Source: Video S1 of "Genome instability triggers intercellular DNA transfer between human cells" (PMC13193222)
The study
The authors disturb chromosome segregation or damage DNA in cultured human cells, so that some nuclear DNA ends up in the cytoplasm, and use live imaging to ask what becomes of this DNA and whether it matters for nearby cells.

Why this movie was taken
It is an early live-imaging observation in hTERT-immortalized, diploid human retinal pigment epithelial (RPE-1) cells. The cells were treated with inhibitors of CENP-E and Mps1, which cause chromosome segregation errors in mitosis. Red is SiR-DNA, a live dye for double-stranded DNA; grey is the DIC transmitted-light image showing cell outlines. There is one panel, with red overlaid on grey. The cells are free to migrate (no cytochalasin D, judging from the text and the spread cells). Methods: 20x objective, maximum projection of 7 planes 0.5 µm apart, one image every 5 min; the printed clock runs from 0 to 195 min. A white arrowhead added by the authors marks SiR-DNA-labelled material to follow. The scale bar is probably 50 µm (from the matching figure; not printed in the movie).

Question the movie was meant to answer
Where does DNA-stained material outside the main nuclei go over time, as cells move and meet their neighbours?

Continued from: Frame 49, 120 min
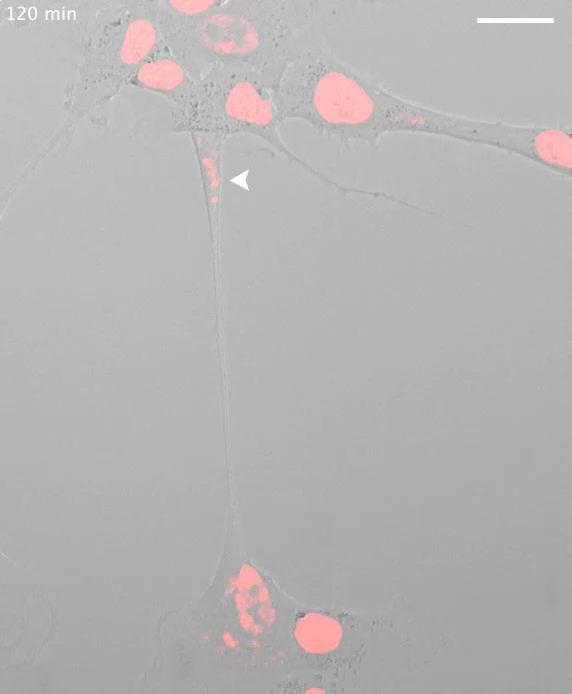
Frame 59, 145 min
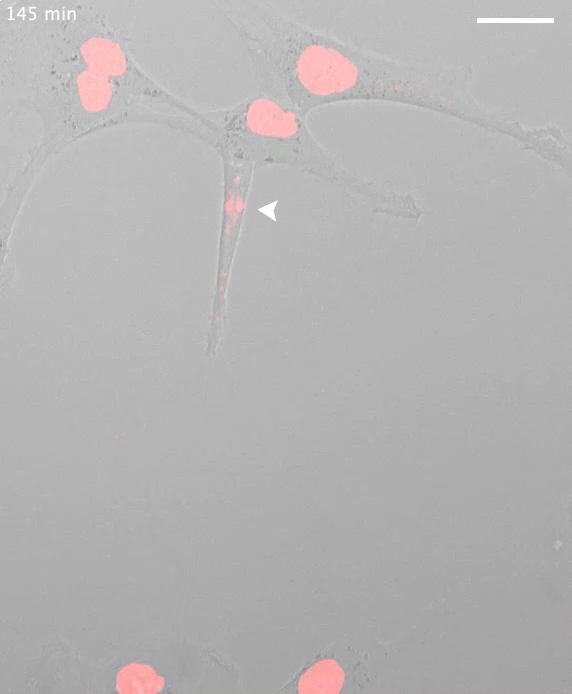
The strap has very probably broken, leaving the arrowheaded DNA in a process cut off from its apparent parent nucleus and still attached to the upper cell. The thread was continuous at 130 min, stretched until nucleus and specks lay about 170 µm apart. By 135 min it ends in a blunt tip while the nucleus has left view, although a filament too thin for DIC could remain.

The upper part had already thickened before the break, as draining cytoplasm would produce. Afterwards it neither snaps back nor rounds up: its tip holds its place, probably by adhesion, while its base swings sideways and closer with the upper cell, so the stub shortens from roughly 75 to 60 µm.

The DNA shifts between a compact patch and scattered specks, a few now farther down the stub. A border still crosses the stub's base, so this looks like an anucleate remnant pressed against the upper cell. DNA and cytoplasm are shed together, but entry into the upper cell is not shown.

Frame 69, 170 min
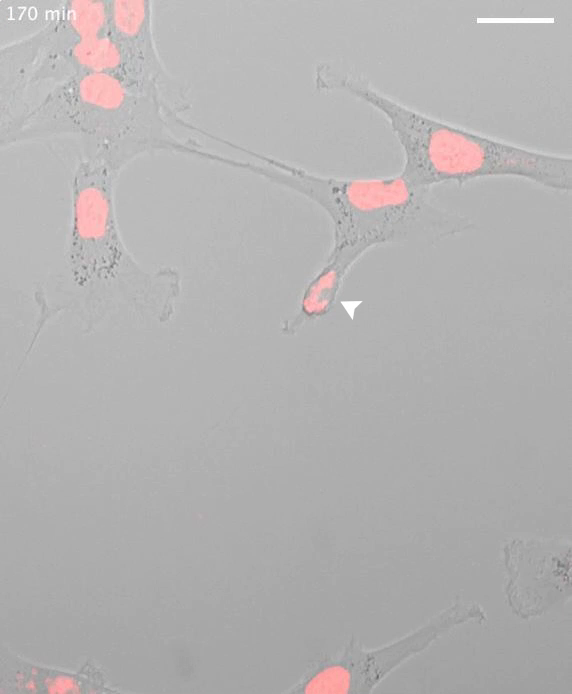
The DNA-bearing stub loses its hold on the substrate and recoils onto the upper cell, gathering its scattered DNA. Until 165 min its tip spreads slightly and advances while the base swings with the migrating upper cell, stretching the stub to about 70 µm. Then the tip moves nearly 45 µm in 5 min and the stub shrinks to roughly 30 µm, too fast for crawling. This supports adhesion having held it under tension.

The SiR-DNA specks, strung over about 35 µm, come together in a 15 µm curved cluster inside a rounded swelling. This is probably passive packing as the cytoplasm shortens, not reassembly into a nucleus. The cluster's stained area is now two to three times that of the compact body at the start, although the brightness of intact nuclei is similar. No DNA is seen entering the stub, so chromatin spreading or better focus is likely; an extra source before the strap broke remains possible.

The border I described across the base is no longer clear from about 155 min, and a neck now runs smoothly into the upper cell. Membrane continuity or early uptake is therefore possible, weakening my reading of a remnant merely pressed against that cell. But the swelling keeps its own outline, and DIC cannot separate fusion from tight adhesion or wrapping. The DNA remains outside the main cell body.

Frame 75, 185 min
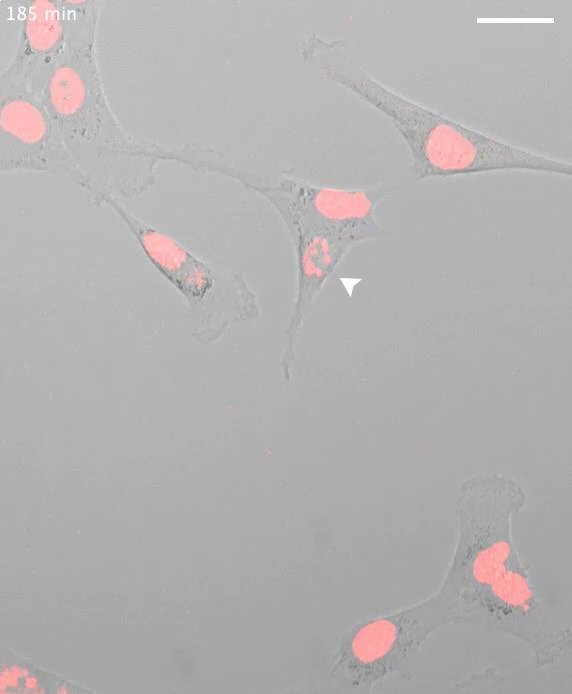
The upper cell draws the arrowheaded DNA inside its outline, the strongest evidence so far for transfer. By 175 min the neck linking the DNA-bearing swelling to this cell has shortened, by 180 min the swelling is only a bulge on the cell's flank, and by 185 min smooth edges enclose both. The DNA now lies about 19 µm from the centre of the cell's nucleus, down from about 38 µm. Membrane fusion, engulfment or tight overlap could each give this outline, so cytoplasmic entry remains unproven.

The DNA stays as specks around a pale centre, separate from the nucleus. A vacuole or organelles might occupy that centre, but no membrane is marked. Beyond it, a thin process lengthens by about 15 µm, so the former stub still protrudes or is now driven by the upper cell.

A second granule-rich cell, across the gap from this one, lurches about 20 µm after 180 min, probably recoiling as one foothold releases. A SiR-DNA patch becomes clear among its granules, either extranuclear DNA brought into focus or dye in vesicles.

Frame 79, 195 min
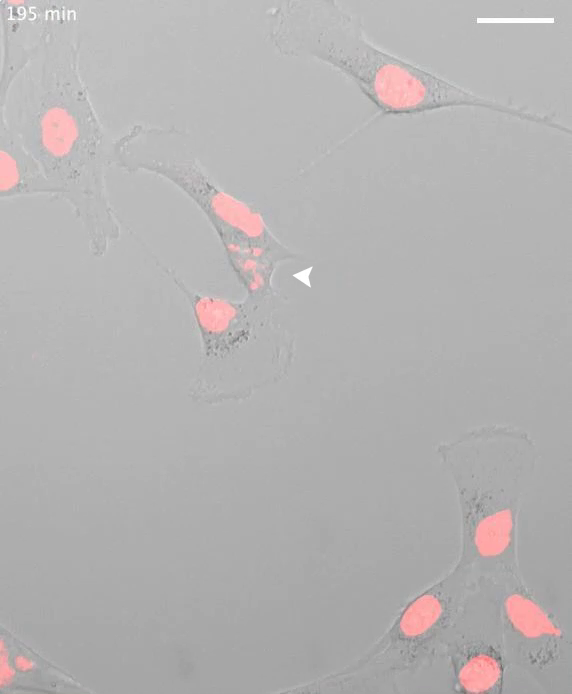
The upper cell now carries the arrowheaded DNA with it as it migrates, strengthening the case for transfer. Its long process is replaced by a broad, ruffled lamella, and its nucleus travels about 13 µm, then 21 µm, as the thin tether to the cell on its other side comes free; loss of that pull probably helped. The DNA follows at the rear, still about 16 µm behind.

The SiR-DNA specks rearrange from a ring into a loose column, the nearest now about 5 µm from the nucleus. The pale centre is gone, so my suggested vacuole there is unlikely. No border separates specks from cytoplasm, which fits uptake or fusion, but overlap or a membrane around the DNA cannot be excluded.

The former stub is no longer resolved where the neighbouring granule-rich cell's lamella advances across it; it may be retracted or hidden. That neighbour's SiR-DNA patch fades, so its earlier appearance was probably focus or dye in vesicles.

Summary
RPE-1 cells adhere, pull on one another and crawl; in this movie those forces moved extranuclear DNA. Inhibiting CENP-E and Mps1 probably produced it in earlier mitoses. At 0 min the arrowheaded DNA, probably a micronucleus, lies beside its apparent parent nucleus. The gap between them varies to 40 min, then a neighbour's recoil (40-45 min) brings body and nucleus together. From 85 min the cells pull apart and a strap of cytoplasm stretches between them. By 100 min the DNA appears as a row of specks; by 110 min nucleus and specks move to opposite ends. The strap very probably breaks at 130-135 min, leaving the DNA in a stub attached to the upper cell. The stub recoils by 170 min and comes within that cell's outline by 185 min; by 195 min the migrating cell carries the DNA behind its nucleus. Tension, cytoplasmic flow and adhesion can account for this transport. A disordered mitosis (75-95 min) showed that new segregation errors were still arising, and its granule-rich product, which reached the strap's upper end at 100-110 min, is the cell that ends up carrying the DNA. Distances take the bar as 25 µm, because a rounded mitotic cell spans a whole bar; 50 µm would make the cells twice their plausible size.

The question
The movie answers partly. The DNA leaves its apparent parent nucleus and ends up travelling with another nucleated cell, which strongly suggests intercellular transfer. Key frames are 0 and 40 min (DNA near its apparent parent nucleus), 110-120 min (opposite movement along the strap), 130-135 min (probable break), 170-185 min (recoil and incorporation) and 195 min (carried along). Three gaps remain. The original owner is inferred, because borders overlapped. Identity is weakest at 90-100 min, when the compact body disappeared and specks emerged; the specks' signal matches the original body's by 120 min but their stained area is two to three times larger at 170 min, so spreading, focus or a second source must be separated. DIC and a projection cannot distinguish fusion, engulfment and tight overlap, so entry into the cytoplasm is unproven. The movie does not test consequences for the recipient, which probably carries segregation errors of its own.

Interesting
1. The compact body became specks as the strap narrowed (90-100 min). Strain may rupture or fragment micronuclei, but focus, or DNA from the squeezed parent nucleus, could explain some specks. Confidence: moderate to low. Test: full-depth imaging with H2B, lamin, NLS reporter and cGAS, with cells drawn through narrow channels.

2. The DNA-bearing stub lasted about 35 min after the probable break, then recoiled and merged with the upper cell's outline. Shed cytoplasm may remain adhesive and be taken up or fuse. Confidence: moderate for the sequence, low for the mechanism. Test: mix cells with different membrane and cytosolic labels, use correlative electron microscopy, and block engulfment.

3. Other extranuclear bodies stayed with their nuclei, in the isolated cell (to 15 min) and the central cell (to at least 110 min). Position within a stretched contact, rather than missegregation alone, may decide which DNA is lost. Confidence: low, from few cells. Test: track many micronuclei on micropatterns while altering contractility or adhesion.

